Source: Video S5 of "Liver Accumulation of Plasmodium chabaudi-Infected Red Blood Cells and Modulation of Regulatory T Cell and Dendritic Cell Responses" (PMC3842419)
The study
The authors infect mice with the rodent malaria parasite Plasmodium chabaudi chabaudi AS and image the exposed liver of anaesthetised animals, to study infected red blood cells and immune cells there. They compare non-infected mice with mice on days 7 and 21 of infection.

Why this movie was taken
It is the day 7 (INF d7) movie of regulatory T cells (Tregs); companion movies show non-infected and day 21 livers. In Foxp3-GFP mice, Tregs are green. The parasites express mCherry (red). Vessels are not labelled, but can be made out from the background fluorescence of the hepatocytes around them. The caption does not explain the yellow and orange objects. Left panel: fluorescence. Right panel: the same field as a model, with Tregs as green dots and their tracks as red lines; track lines can be present where no dot is shown. Spinning disk confocal, 20X objective, 7 to 10 planes 2 µm apart. The printed clock runs from 0.00 to 29.26 min over 78 frames. Grid squares are 20×20 µm.

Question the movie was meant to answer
How are Tregs distributed in the liver on day 7 of infection, and how, if at all, do they move?

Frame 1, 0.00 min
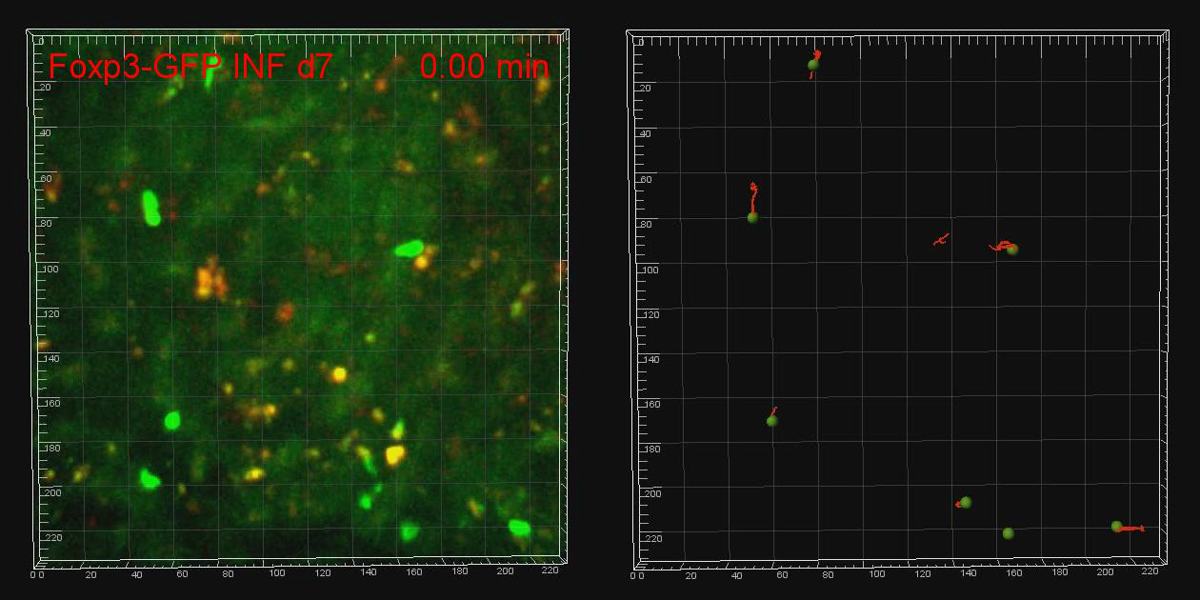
The liver filters portal and arterial blood through sinusoids, narrow channels between plates of hepatocytes, where slow flow lets circulating leukocytes touch the endothelium and the resident macrophages, the Kupffer cells. In blood-stage *P. chabaudi*, parasites live in red cells passing through these channels, and day 7 falls at the peak of parasitaemia. Tregs, reported here by Foxp3-driven GFP, restrain effector T cells and antigen-presenting cells, partly through close-range contact, so their positions and movement determine which cells they can regulate. The movie asks whether they crawl, stay put or are carried by blood.

At this moment, eight bright Tregs lie scattered singly through the tissue rather than gathered in a cluster, and a thin, fainter GFP strand runs near the lower yellow objects. The three in the upper half are elongated, about 13 to 15 µm long, a shape that fits crawling or squeezing along a sinusoid; most others are more compact. One abuts a yellow object, though a single frame cannot show an interaction. The yellow and orange objects emit in both channels, so they are not simply mCherry parasites. Phagocytes loaded with infected red cells or pigment are a guess; in other work on this infection, nearly all the Kupffer cells left on day 7 contain malaria pigment (PMC9671901). The tracks, already drawn at time zero, presumably preview later movement: most span under 20 µm, hinting at local crawling, and one bright Treg has none.

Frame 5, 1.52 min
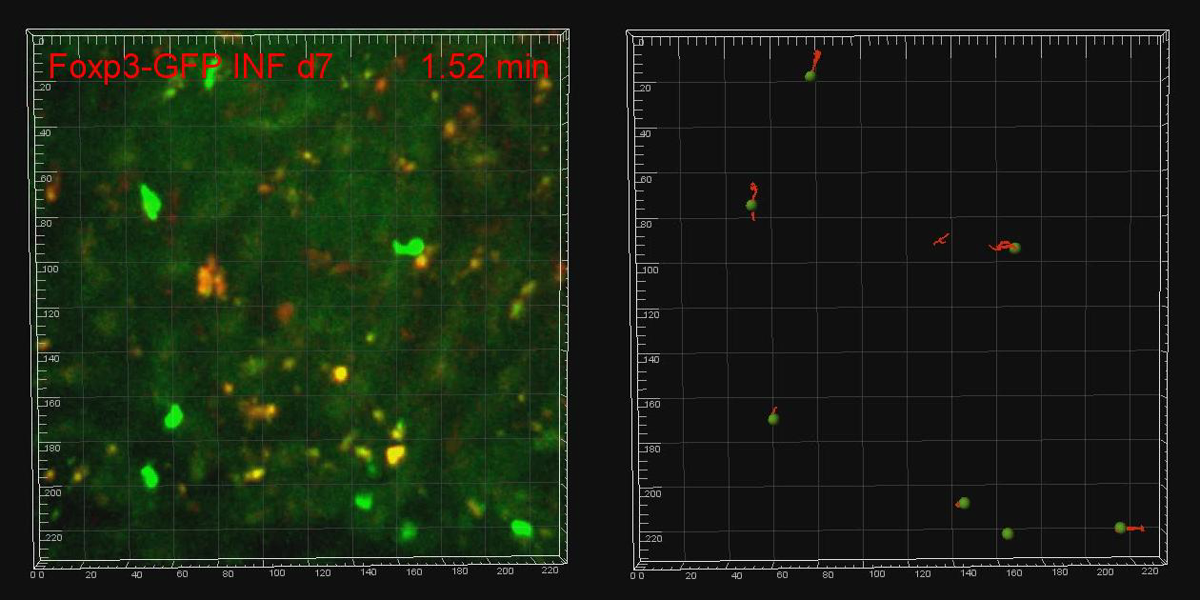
The Tregs stay in the tissue and remodel their shape without travelling far, as crawling or probing T cells do and cargo carried by blood does not. The Treg beside the yellow object keeps its body there while sending a thin process out of the opposite side after about 0.8 min, which thickens by 1.52 min. This is probably actin-driven protrusion, though a trailing uropod would look similar. The Treg in the upper left changes from a rod to a form with one tapered end, and the round one further down grows a pointed tip.

Neighbouring yellow and orange objects hold their places, so tissue drift does not explain these changes. Modelled Tregs shift by about 6 µm at most, and some of that is probably the tracked centre moving within a reshaping cell. Their dots follow lines already drawn, supporting the preview reading. A faint GFP strand near the lower yellow objects shrinks, by retraction or by leaving the imaged planes.

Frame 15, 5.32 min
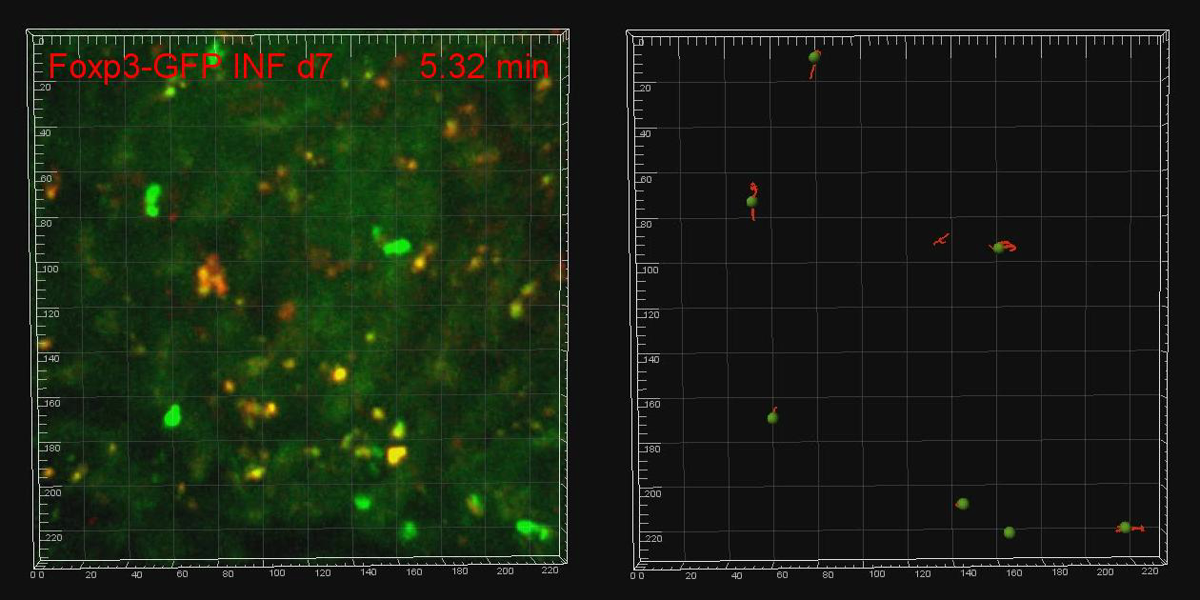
The Tregs crawl in short steps and reverse, so each patrols a small stretch of tissue. The Treg beside the yellow object shifts its body into the process it had sent out, about 7 µm and mostly by 2.28 min, then loosens from that object; this makes the process a leading protrusion rather than a uropod. A small GFP spot next to it from 4.18 min, faintly linked by 5.32 min, is either its branch or a second Treg.

The upper-left Treg slides several µm one way, then back along the same line while its waist pinches, as expected, though unproven, of actomyosin-driven crawling in a narrow sinusoid. The one below it rounds up and repolarises in place.

The untracked Treg further down dwindles over about 3 min and disappears, probably by crawling out of the thin imaged volume. Another compact GFP-positive cell appears among the lower Tregs by 4.18 min and is gone by 5.32 min, perhaps a circulating Treg pausing briefly, though passage through the imaged depth is possible.

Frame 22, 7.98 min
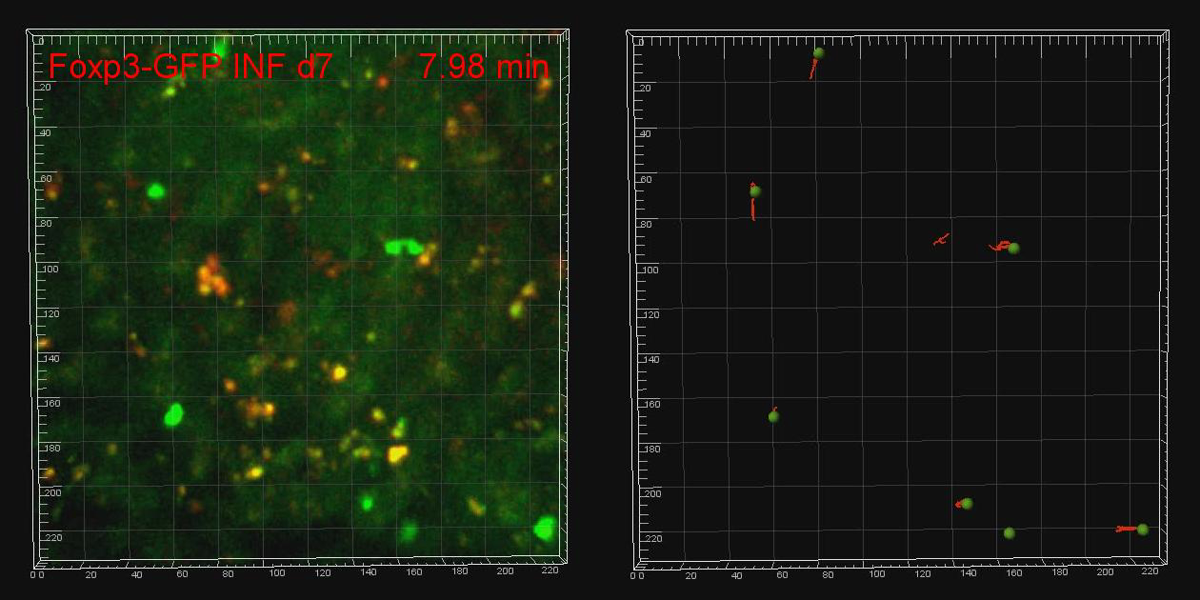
The Tregs keep switching between stretched and compact forms, extending and then drawing the body in, so vigorous shape change yields little net travel. The lower-right Treg, about 15 µm long at 5.32 min, gathers into its outer end, shifting its tracked centre by about 8 µm, mostly by 6.08 min. The upper-left one reverses again after 6.08 min and rounds up, while its lower neighbour stays put.

The Treg near the yellow object stretches back toward it and touches it again from about 7.6 min. At that time a thin strand joins its body to the GFP spot behind; by 7.98 min spot and strand are gone and the cell is two-lobed. This favours the spot being its own trailing process, probably pulled in by contraction, though a second Treg drawing alongside remains possible.

Two untracked GFP-positive objects appear at 6.84 min, 20 to 30 µm from the stationary lower-left Treg, and are absent 0.38 min before and after. One has a faint tail of more than 10 µm and the other a smeared edge. With so short a stay, this suggests Tregs carried by blood through a sinusoid, while the crawlers remain.

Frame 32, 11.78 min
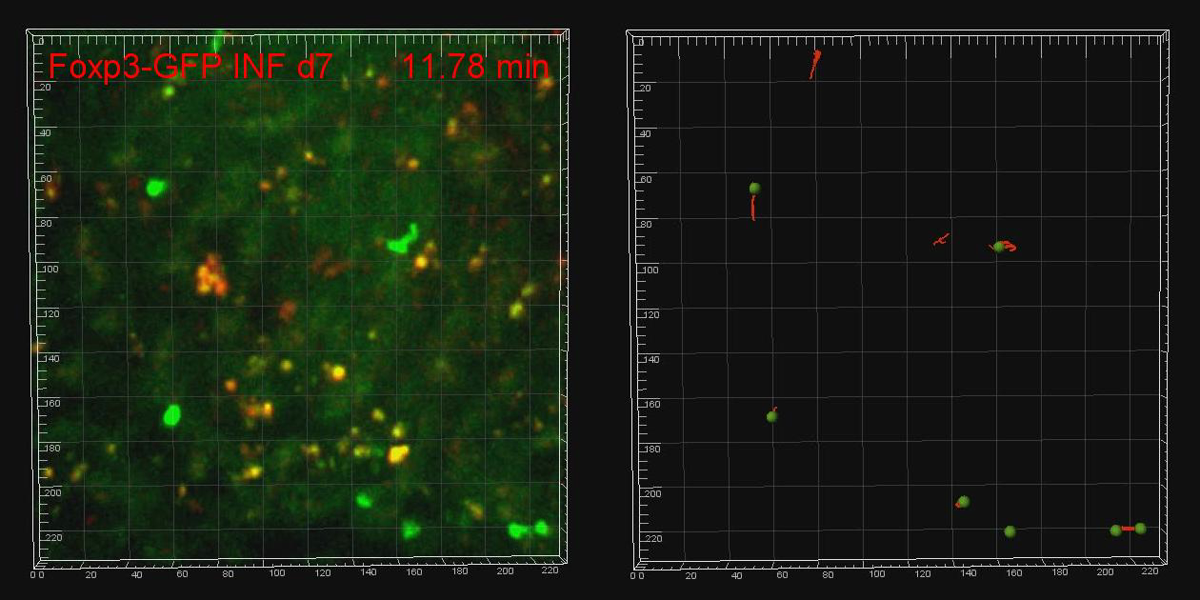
The Tregs still probe by stretching and recoiling rather than relocating. The one touching the yellow object sends a long process from its far end, continuous with the body by 9.12 min; the cell then spans over 20 µm. The link thins, leaving a faint swelling that shrinks while the body withdraws from the object between 10.64 and 11.02 min. By 11.78 min the cell has a new arm at an angle. This strengthens the single-cell reading of the earlier spot and strand, and suggests that its contact with the object is intermittent.

The lower-right Treg, compact until 9.88 min, becomes two bodies with a narrow waist by 10.64 min. It had stretched along this line before, so this is probably one cell extending again, counted twice by the model; two overlapping Tregs separating also fits. Division is unlikely at this speed.

The uppermost Treg loses its dot by 11.02 min as it slips toward the field's edge, so it has not necessarily left the tissue. The others reshape almost in place.

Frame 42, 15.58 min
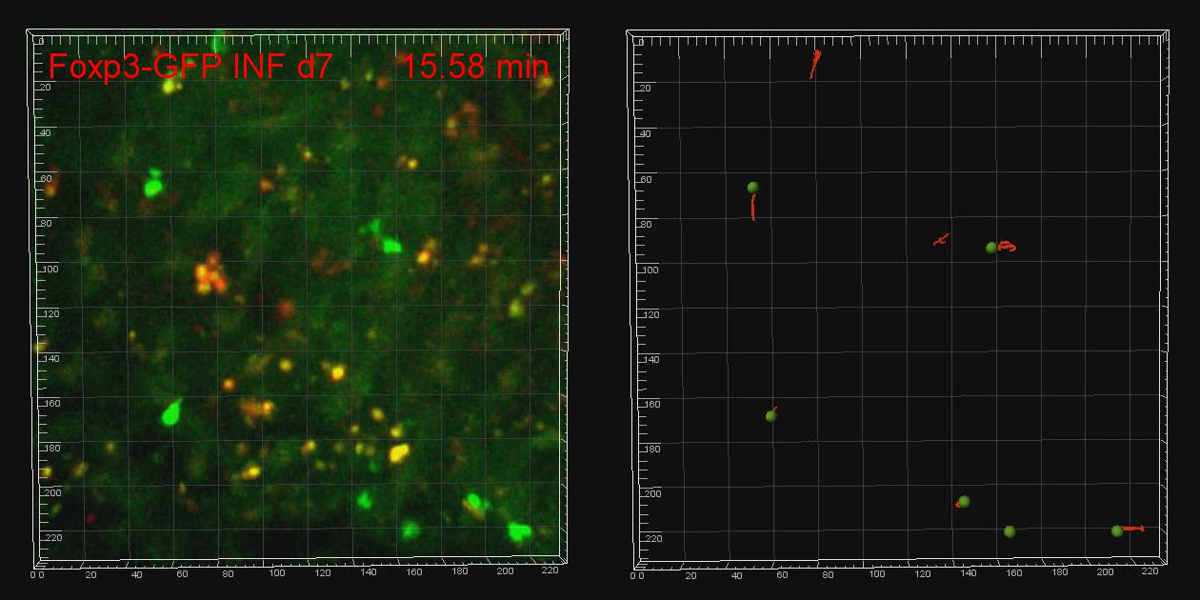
The Tregs keep patrolling within about one cell length, and the one near the yellow object makes a full return trip. It pulls in its angled arm, rounds up against the object by 12.54 min, stays until about 12.92 min, then stretches away by 13.68 min. Its body withdraws about 9 µm, and a branched-off process with a swollen tip leads away from the object, so the contact is brief and repeated, perhaps sampling a phagocyte.

The lower-right pair fuses back into one body by 12.92 min, which favours one Treg extending and recoiling over two separating. The upper-left Treg pushes out a small knob, nearly detached in appearance at 13.68 min, and keeps it; its lower neighbour repeatedly grows and loses a pointed tip without moving.

A GFP-positive cell emerges beside another yellow-orange object from about 14.44 min and brightens by 15.58 min. This gradual appearance suggests a Treg crawling into the imaged depth rather than flowing past. The uppermost Treg regains its dot briefly, confirming that it lingers at the field's edge.

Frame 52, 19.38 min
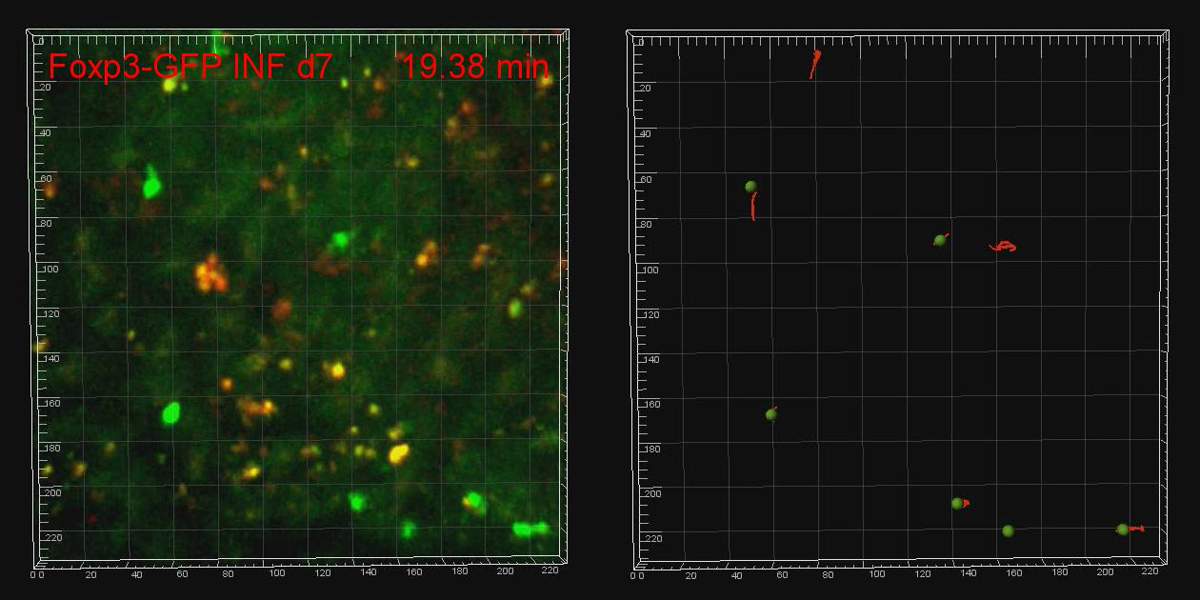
The Treg that kept returning to the yellow object now leaves it, and a probing process becomes a path of travel. Its branched process, which leads through the same place it had reached into several times before, resolves into one long curved strand by 16.72 min. By 17.48 min the old body has faded while the far end brightens, and the trailing strand is then drawn in until the cell is compact at 19.38 min, roughly 20 µm from its body at 16.72 min and almost 30 µm from where it lay at the start. Most of the shift takes about 1.5 min, probably by cell contents flowing into the anchored front while the rear contracts. The model starts a separate track here, so it splits what looks like one journey and understates this Treg's range; patrol within one cell length no longer holds for it.

Others still probe without relocating: the lower-left Treg extends a knobbed arm by 17.48 min and retracts it by 19.38 min, and the lower-right one stretches along its usual line again. The newcomer stays beside its yellow-orange object, which supports arrest or slow crawling over flow.

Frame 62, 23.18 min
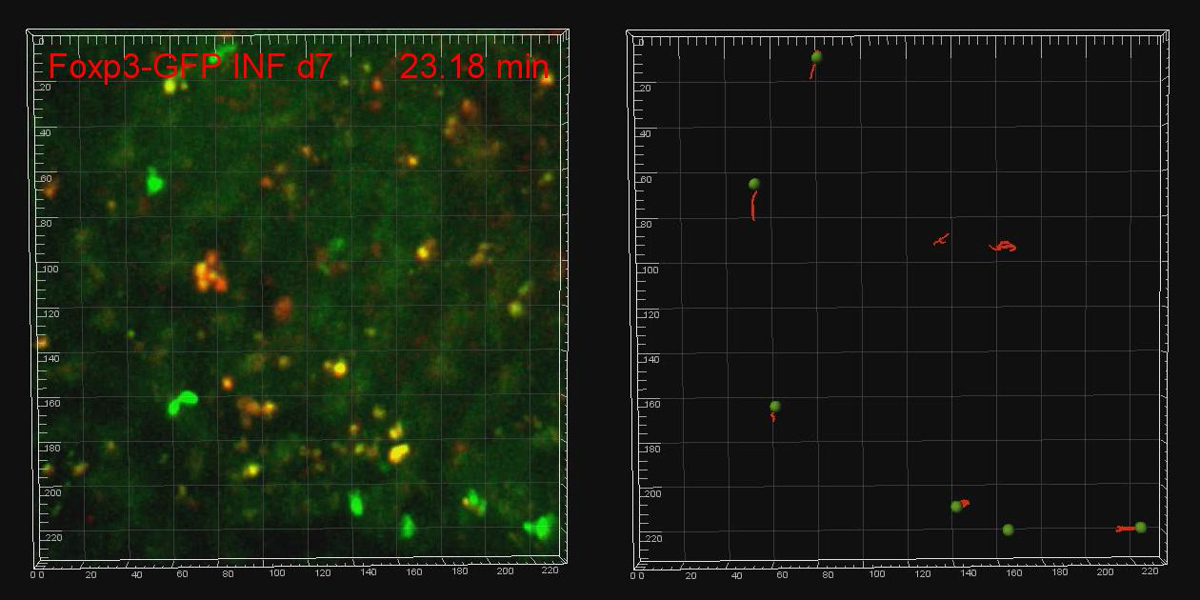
The Treg that travelled away from the yellow object does not settle. It puts out several short arms at 20.14 min beside a faint orange object, as if probing in several directions, and by 21.28 min it curves round that object's edge. It dims from about 20.9 min to a trace by 23.18 min. Neighbouring objects stay in focus and other Tregs stay bright, so it has probably crawled out of the thin imaged depth, and its measured path is a minimum. Death with GFP loss is possible but less likely.

The lower-left Treg sends a knobbed arm out again by 20.14 min. This time it keeps the arm for at least 3 min, and by 23.18 min the arm is thicker and the body slimmer. Cell contents are probably flowing into the arm, the sequence that preceded the other Treg's journey, though it could still recoil. The lower-right Treg again gathers into its outer end, mostly by 22.42 min, moving its tracked centre about 8 µm.

The newcomer dims at about 21.7 to 22.0 min and brightens again by 23.18 min at its yellow-orange object, probably moving slightly in depth. A round GFP-positive cell shows for one frame, 19.76 min, near the side edge of the field, another probable passer-by in the blood. The uppermost Treg is back at the field's edge.

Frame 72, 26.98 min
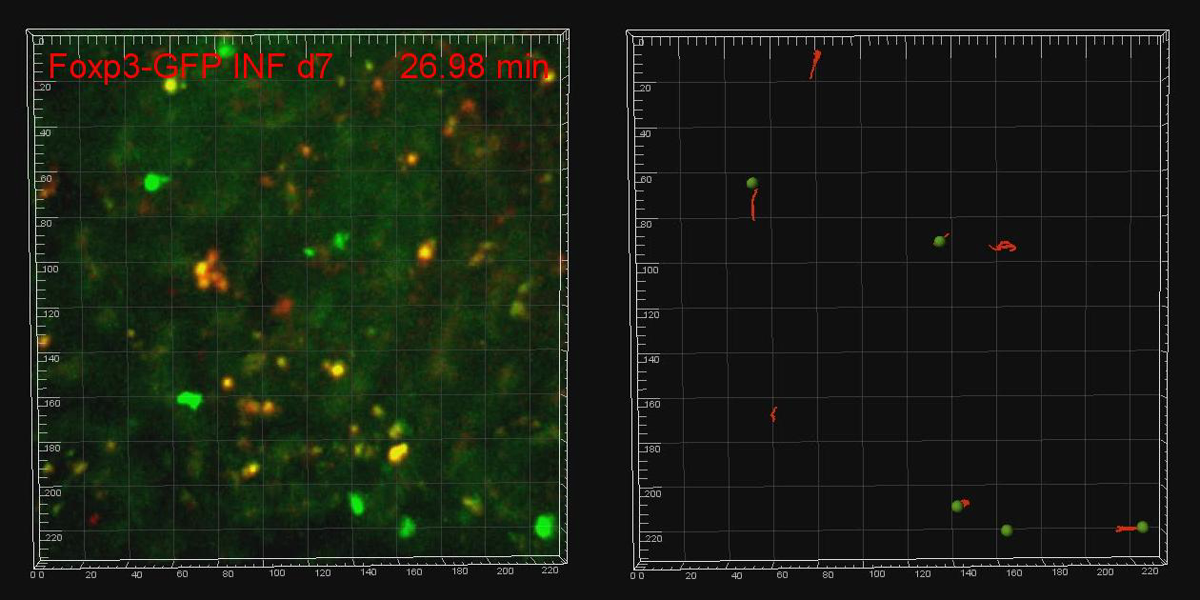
The lower-left Treg now completes the move its arm prepared: the arm swells as the body slims, and between 25.08 and 25.84 min the rear is drawn in, leaving a compact cell about 10 µm from the old body. Slow filling followed by a quick withdrawal resembles the other Treg's journey and probably reflects anchoring at the front, then actomyosin contraction at the rear. Its dot is missing after 23.18 min, so the model misses this step.

The traveller that had dimmed stays a trace until 26.22 min. From 23.56 to about 25.08 min a second faint GFP spot lies across the faint orange object from it, as if the Treg stretched past that object, mostly outside the imaged depth. It shines again at 26.98 min at the same site, with a GFP spot about 14 µm away. This favours movement in depth over death, though a different Treg arriving is possible. The spots may be parts of one stretched cell or two cells.

The newcomer fades by 25.46 min while its yellow-orange object stays, so its stop of about 11 min was temporary, at least in these planes. A GFP-positive cell appears for one frame, 26.60 min, to the side of the lower-left Treg, probably carried by blood. The upper-left Treg rounds up, then extends short knobs in changing directions without travelling.

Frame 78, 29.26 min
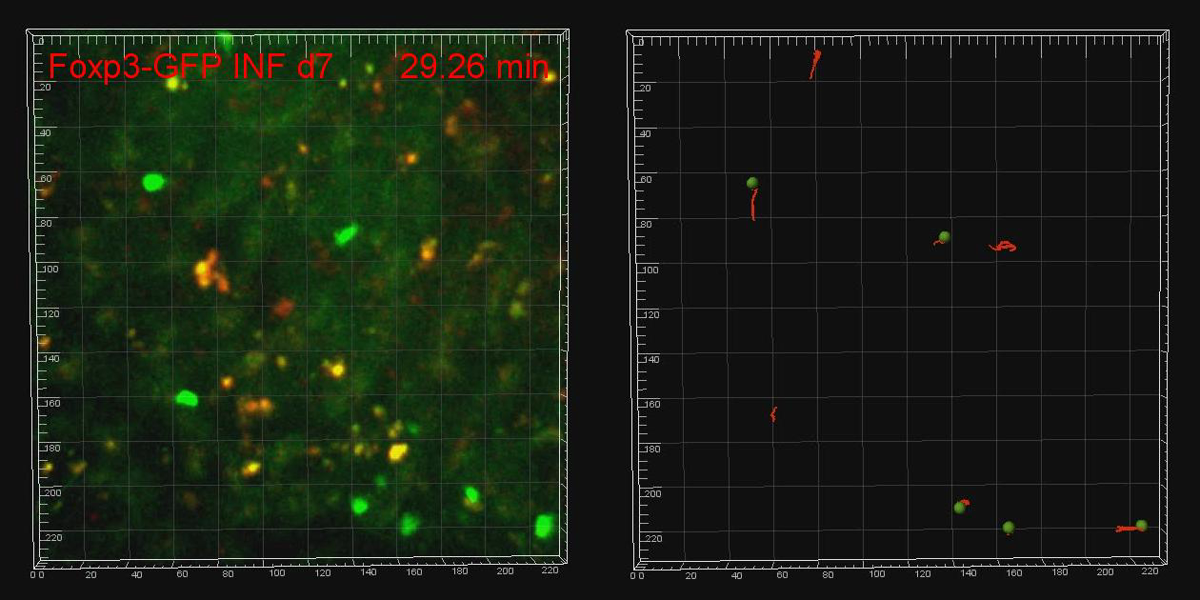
The Treg that had travelled away from the yellow object gathers itself back into one compact cell. At 27.36 min a faint strand leads from its smaller spot toward the body. Spot and strand are gone by 27.74 min, while the body stretches away from them, forks briefly at its rear at 28.50 min, and ends as a bright rod about 10 µm long. This favours one stretched cell drawing in its tail over two Tregs, and its recovered brightness makes death an unlikely reason for the earlier dimming.

The lower-left Treg holds its new position, so that step was a real relocation. The upper-left one pulls in its knob and rounds up. From about 28.12 min GFP brightens again beside the very yellow-orange object where the newcomer had lingered. The gap of under 3 min and the shared site suggest that the newcomer had slipped in depth and returned, though a second Treg stopping there is possible.

Over 29 min, then, these day 7 Tregs stay scattered and mostly crawl locally, with occasional longer moves, while a few GFP-positive cells flash past. Such patrol could let each sample nearby cells repeatedly, though the movie does not show suppression.

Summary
Tregs in the day 7 liver remain singly scattered among hepatocytes and move by reshaping themselves: a cell sends out a process, then either recoils or moves its body into it. The Treg that starts against a yellow object extends and withdraws for 16 min, returning to the object at about 7.6 and 12.5 min and reaching repeatedly into the same place on its other side. Between 16.72 and 19.38 min it moves roughly 20 µm away along one strand through that place, dims to a trace by 23.18 min, probably by moving in depth, and is bright again at 29.26 min, about 27 µm from its start. The lower-left Treg fills an arm from 20.14 min and pulls in its rear by 25.84 min, shifting about 10 µm. The upper-left Treg reverses in the first 8 min and ends about 9 µm from its start once slow tissue drift is allowed for. The lower-right one stretches repeatedly along one line, and a lower-central one does not move relative to the tissue. GFP-positive objects seen in one frame only, at 6.84, 19.76 and 26.60 min, may be flowing cells. Actin protrusion and rear contraction are the probable engine, and local patrol a plausible function.

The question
This movie answers the question partly. On day 7, about eight Tregs at a time are dispersed across the roughly 230 µm field without clustering (0.00, 15.58, 29.26 min). Most crawl slowly, reverse and stay within about 10 to 15 µm of where they began; one relocates over 20 µm and at least one is stationary. Sustained residence and shape change argue against carriage by blood for these cells. T cells are known to crawl inside liver sinusoids (PMC7527534), but vessels are unlabelled here, so a position inside them is inferred, and the thin volume and broken tracks understate movement. In the companion movies the non-infected liver opens with two small, compact Tregs in a 360 µm field, and the day 21 liver shows only a few, mostly rounded ones. That fits a denser, more shape-changing population on day 7, but these are single fields with different settings, so they do not prove that infection causes the behaviour.

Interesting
First, one relocation follows repeated reaching along the path later taken, and another follows slow filling of an arm and quick rear withdrawal (16.72 to 19.38 and 20.14 to 25.84 min). This could mean that front anchoring decides between probing and travel. I am fairly sure of the sequence, not of the cause; an F-actin reporter with myosin II or integrin blockade would test it.

Second, Tregs touch yellow-orange objects for minutes and then leave (the first Treg at about 0 to 2, 7.6 to 10.6 and 12.5 to 13.3 min; the newcomer from about 14.4 to 25.5 min, with GFP at the same object again from 28.1 min). They may be sampling phagocytes loaded with infected red cells or pigment. My confidence is low: across the movie, Tregs lie within 2 µm of such objects no more often than randomly placed copies of them (about 13% against 19%), so chance contact suffices, although repeated returns by single cells remain suggestive. F4/80 and CD11c labelling with spectral imaging would identify the objects.

Third, an immobile lower-central Treg lies near active ones throughout. It could be held by antigen recognition or adhesion, or be confined. The stillness is clear, the reason unknown; calcium imaging, MHC class II or LFA-1 blockade, and vessel labelling would help.

